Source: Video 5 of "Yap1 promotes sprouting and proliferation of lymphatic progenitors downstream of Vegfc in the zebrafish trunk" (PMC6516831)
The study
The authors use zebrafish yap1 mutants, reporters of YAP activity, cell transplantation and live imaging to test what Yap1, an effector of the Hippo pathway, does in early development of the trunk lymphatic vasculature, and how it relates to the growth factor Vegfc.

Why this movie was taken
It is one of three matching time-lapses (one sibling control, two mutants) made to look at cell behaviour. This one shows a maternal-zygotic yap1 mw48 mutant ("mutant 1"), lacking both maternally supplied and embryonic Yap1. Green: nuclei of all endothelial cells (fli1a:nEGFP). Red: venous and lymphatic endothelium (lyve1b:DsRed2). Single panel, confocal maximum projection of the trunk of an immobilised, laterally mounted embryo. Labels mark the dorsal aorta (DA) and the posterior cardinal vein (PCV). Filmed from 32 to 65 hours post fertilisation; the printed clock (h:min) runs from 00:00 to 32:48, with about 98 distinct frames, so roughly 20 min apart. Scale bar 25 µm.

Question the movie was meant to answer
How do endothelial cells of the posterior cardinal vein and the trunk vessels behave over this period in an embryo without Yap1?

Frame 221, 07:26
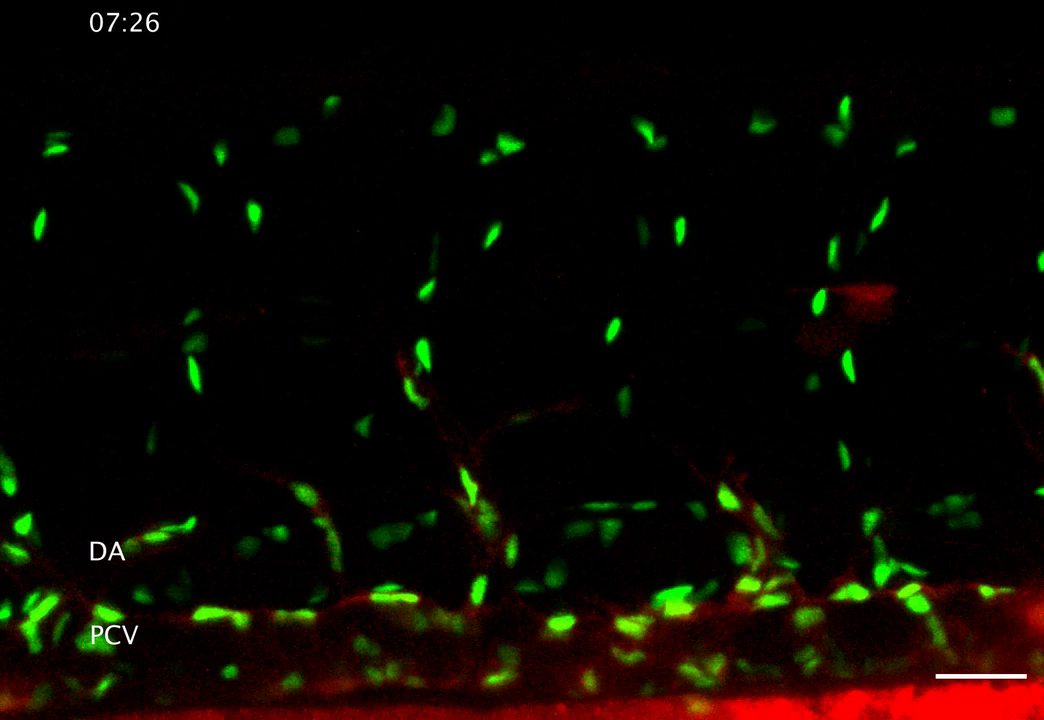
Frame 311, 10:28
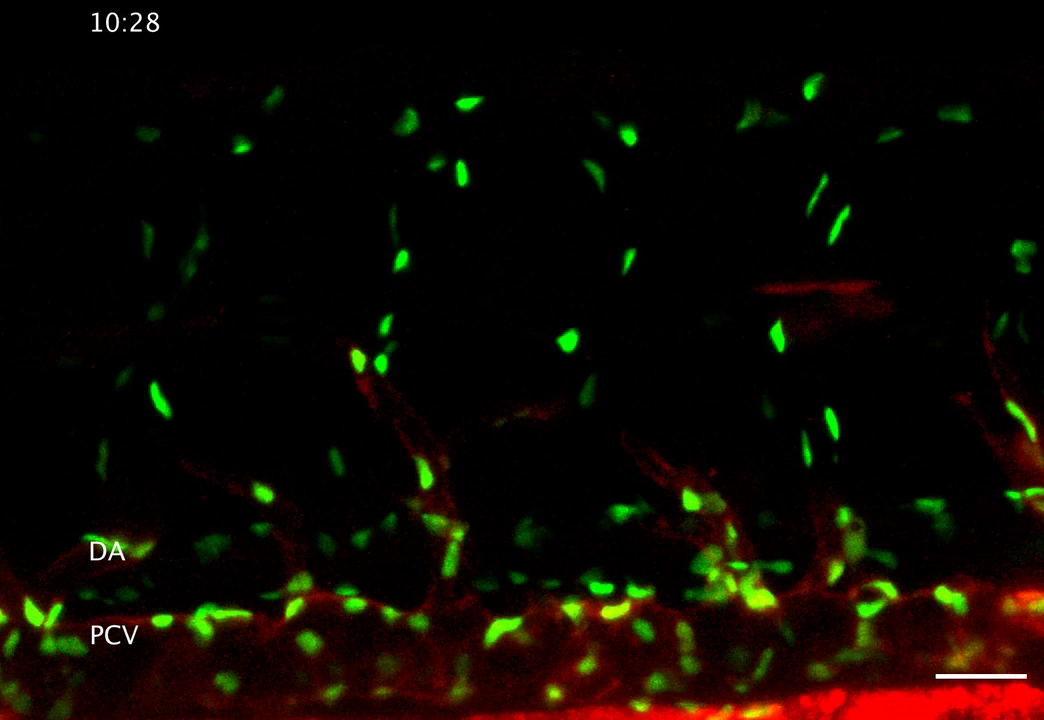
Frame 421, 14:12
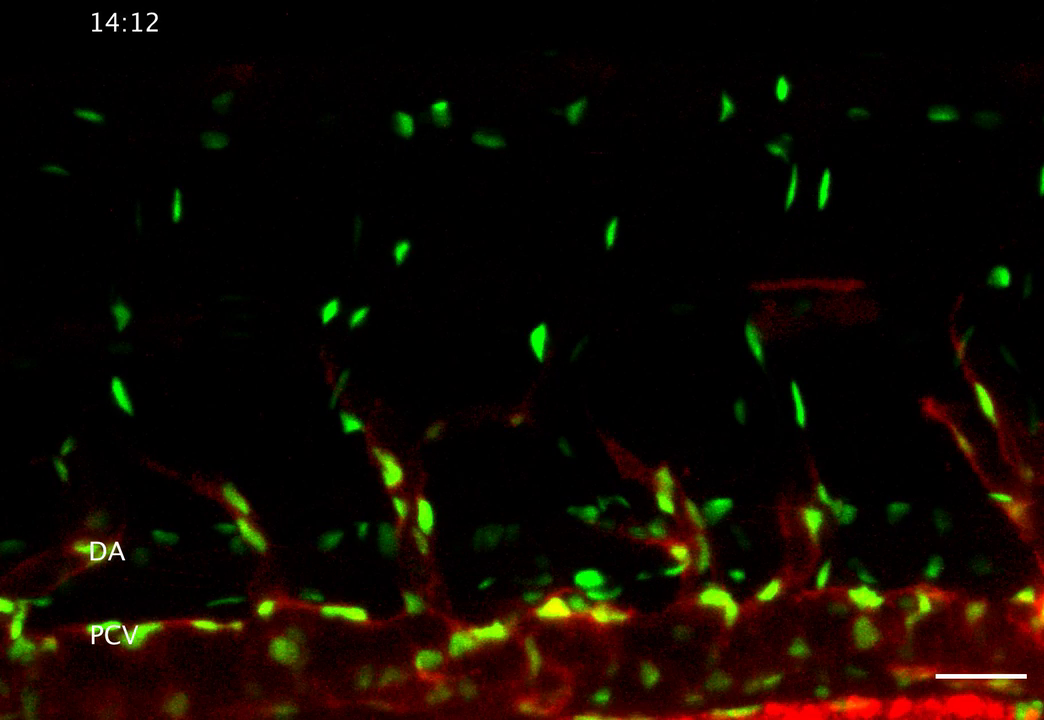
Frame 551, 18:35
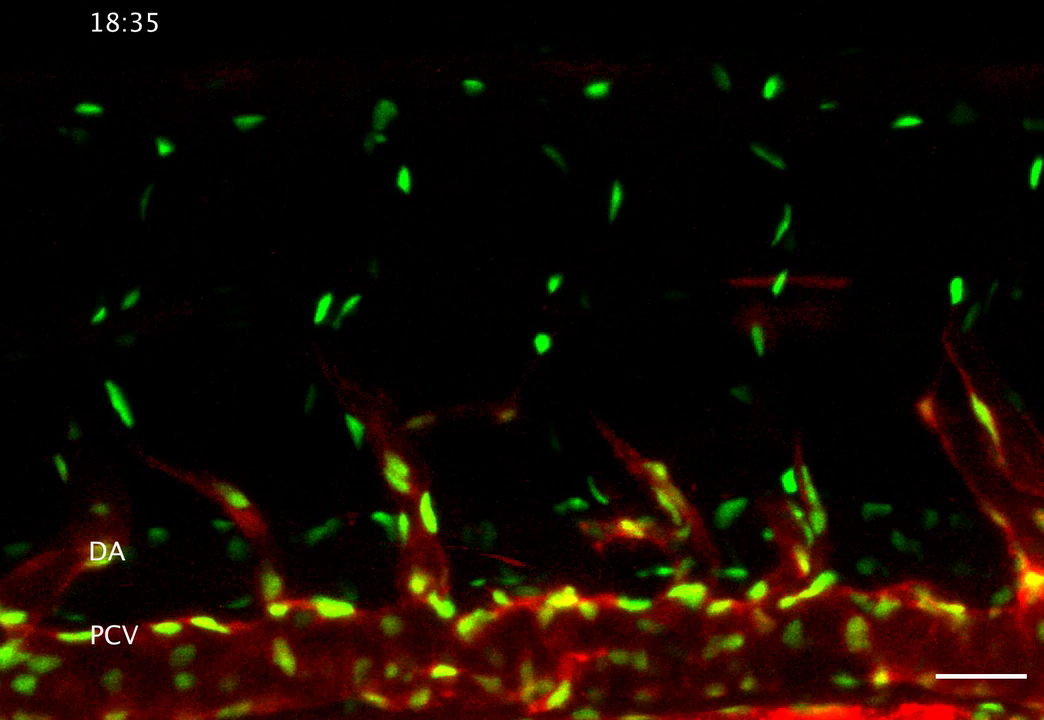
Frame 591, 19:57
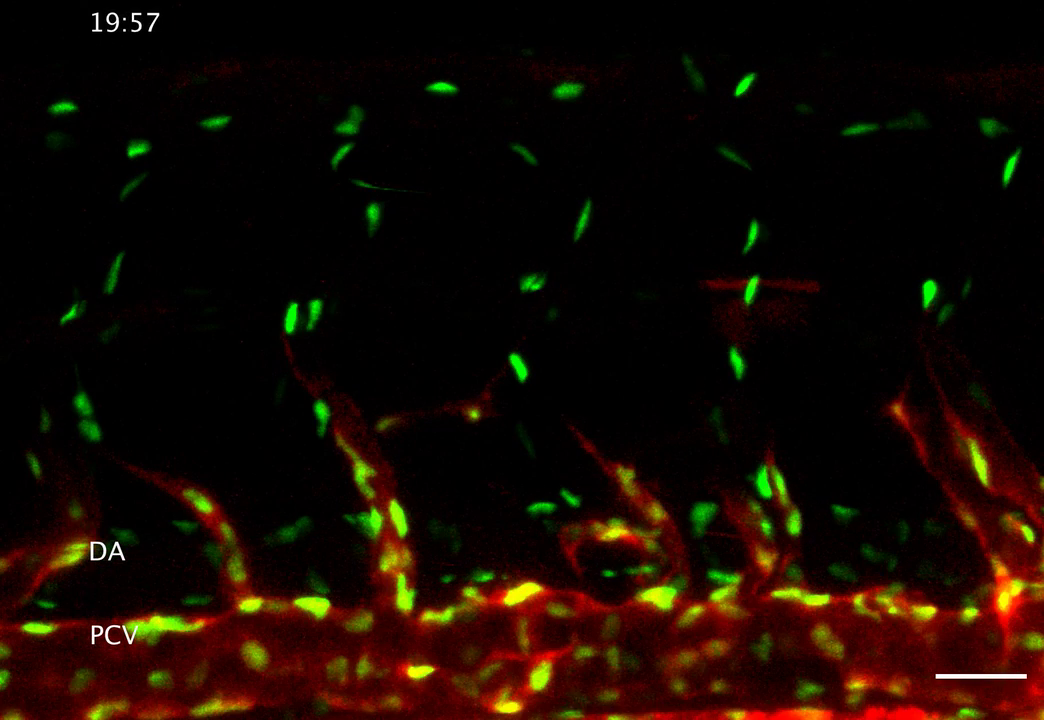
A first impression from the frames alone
A two-cell horizontal venous arch supplies the neighbouring artery from the side. Seen in the frames: a faintly lyve1b:DsRed2-positive cell leaves its sprout sideways. Its link is undetectable for several hours, then visible again from about 12:51. One nucleus gives way to two, and the bridge lasts about 20 h. Late on, the outer cell climbs the neighbouring artery, and no upright sprout from the vein is seen directly beneath the arch. Established: wild-type precursors turn laterally, but at the myoseptum and slightly higher. Inference: the turning programme may survive without Yap1 while the stopping height or substrate recognition fails, so parachordal-like cells end up as an inter-artery venous link.

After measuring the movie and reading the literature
Sideways venous bridge in one yap1 mutant fish
In one zebrafish embryo lacking Yap1, cells from one vein sprout turned sideways, made a thin two-cell bridge to the next body-segment vessel and grew up alongside it, at about the height where lymphatic precursors normally settle, so it may be a misconnection of a kind already published or just an unusual precursor row.

What is untested comes first: there is no perfusion, depth, Prox1 or located myoseptum, and only one arch exists, from 1 of about 6 sprouts in mutant 1, against none of about 5 in the sibling and none of about 6 in mutant 2 (by eye). Neither dependence on Yap1 nor venous drainage can be judged.

What is seen is clear. A vein sprout sends a red tip sideways at about 06:05; a nucleus follows by 07:26. Two nuclei are first separable at 10:28 and seen steadily from about 13:50; division is inferred. The bridge lasts at least 25 h. The reported gap is only dimness, 5.5-17 grey levels over a background near 1. From 13:51 a red process runs up along the next intersegmental vessel in projection, and at about 22:00 the outer nucleus turns the corner. A dim green nucleus below the corner slips toward the aorta by about 24:20, on an uneven track, and might be contralateral. The neighbouring sprout that leaned this way shortens and loops.

The first reader inferred that cells turn correctly but stop too low. Turning is plausible. The low stop is not established: from vein roof to dorsal vessel the arch sits at 0.38, sibling parachordal cells at 0.41, mutant-2 rows at 0.39. Against that, it is 7-10 µm lower than those rows from aortic-roof nuclei, about 11 µm below the vessel-chevron apex and about 30 µm below muscle-like streaks. Chevron and streaks agree in the sibling and conflict here; embryo roll could do this.

My reading, at 50%, is a lateral misconnection. Its main rival is an unusual parachordal row. Persistent attachment does not separate them, because sibling rows still have stalks to the vein at 33:07 and a mutant-2 row stays joined to a sprout. Only the bend up along the vessel sets the arch apart.

The source text describes retraction, loops and fusions generally. Figure 3H places unexplained arrows on this arch. The nearest paper opened, on vash1 knockdown, reports secondary sprouts reaching two vessels (13.8% against 2.4%), attached parachordal cells, and intersegmental links at the myoseptum, 10 of 15 lumenised. Normal three-way connections and loss of the aortic link are also published. What remains new is one link's detailed history in a yap1 mutant.

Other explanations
(a) A sparse, dim parachordal row in or near the normal plane, about 25%. For: height; chevron apex 370-380 px in the early block of all three movies, only about 11 µm dorsal to the arch; attached parachordal rows in sibling and mutant 2. Against: it bends up along the ISV; it is about 7-10 µm lower relative to aortic-roof nuclei; faint green muscle-like streaks lie at y=305, about 30 µm dorsal to it, while in the sibling they lie at the parachordal row (372). Roll of the embryo could explain the 65 px conflict.
(b) Ordinary sprout reaching two ISVs, unrelated to Yap1, about 20%. For: 2.4% of control cases in print; a single arch here. Against: other sprouts in this embryo are abnormal, as the authors report.
(c) Artefact, muscle fibre or overlap, about 5%. Against: two nuclei and 25 h of coherent movement; the sibling red streak is static and has no nuclei.
(d) Add-on, not exclusive of the main reading: venous takeover of the ISV through the arch, about 10%. For: upward movement, loss of the ventral nucleus. Against: no perfusion or arterial marker; the vessel side is unknown.

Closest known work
Nearest: PMC7904002 (opened), vash1 knockdown. Same: secondary sprouts reach two ISVs (13.8% against 2.4% of controls); parachordal cells reduced and often attached to venous ISVs; ISV-to-ISV links at the horizontal myoseptum at 52 hpf and 4 dpf, 10 of 15 lumenised. Differs: other gene, more sprout divisions. Left as new: only the hour-by-hour history of one such link in a yap1 mutant.
PMC6737902 (opened): normal transient three-way connections, loss of the aortic link in vein formation, and lymphangioblasts emerging from venous ISVs. Differs: concerns the sprout's own ISV; no lateral arch found in passages read.
PMC8205915 (opened): grb2b mutants; sprouts join ISVs without reaching the myoseptum; no arch in passages read.
PMC6033906 (Yap/Taz in the cardinal vein): search result only, not opened.

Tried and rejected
Lower stopping height: not established, landmarks conflict. Disappearing link: rejected. Failure to detach as the defect (my earlier reading): withdrawn, since sibling and mutant-2 rows also stay attached. Red streaks as further arches: rejected. Automated track of the bright ISV nucleus jumped to another nucleus around frames 451-491 and is discarded. Later chevron fits are flat and drift (370-450 px), so only the early block is used. Streak detection found only 5 objects in mutant 2, so that landmark is missing there.

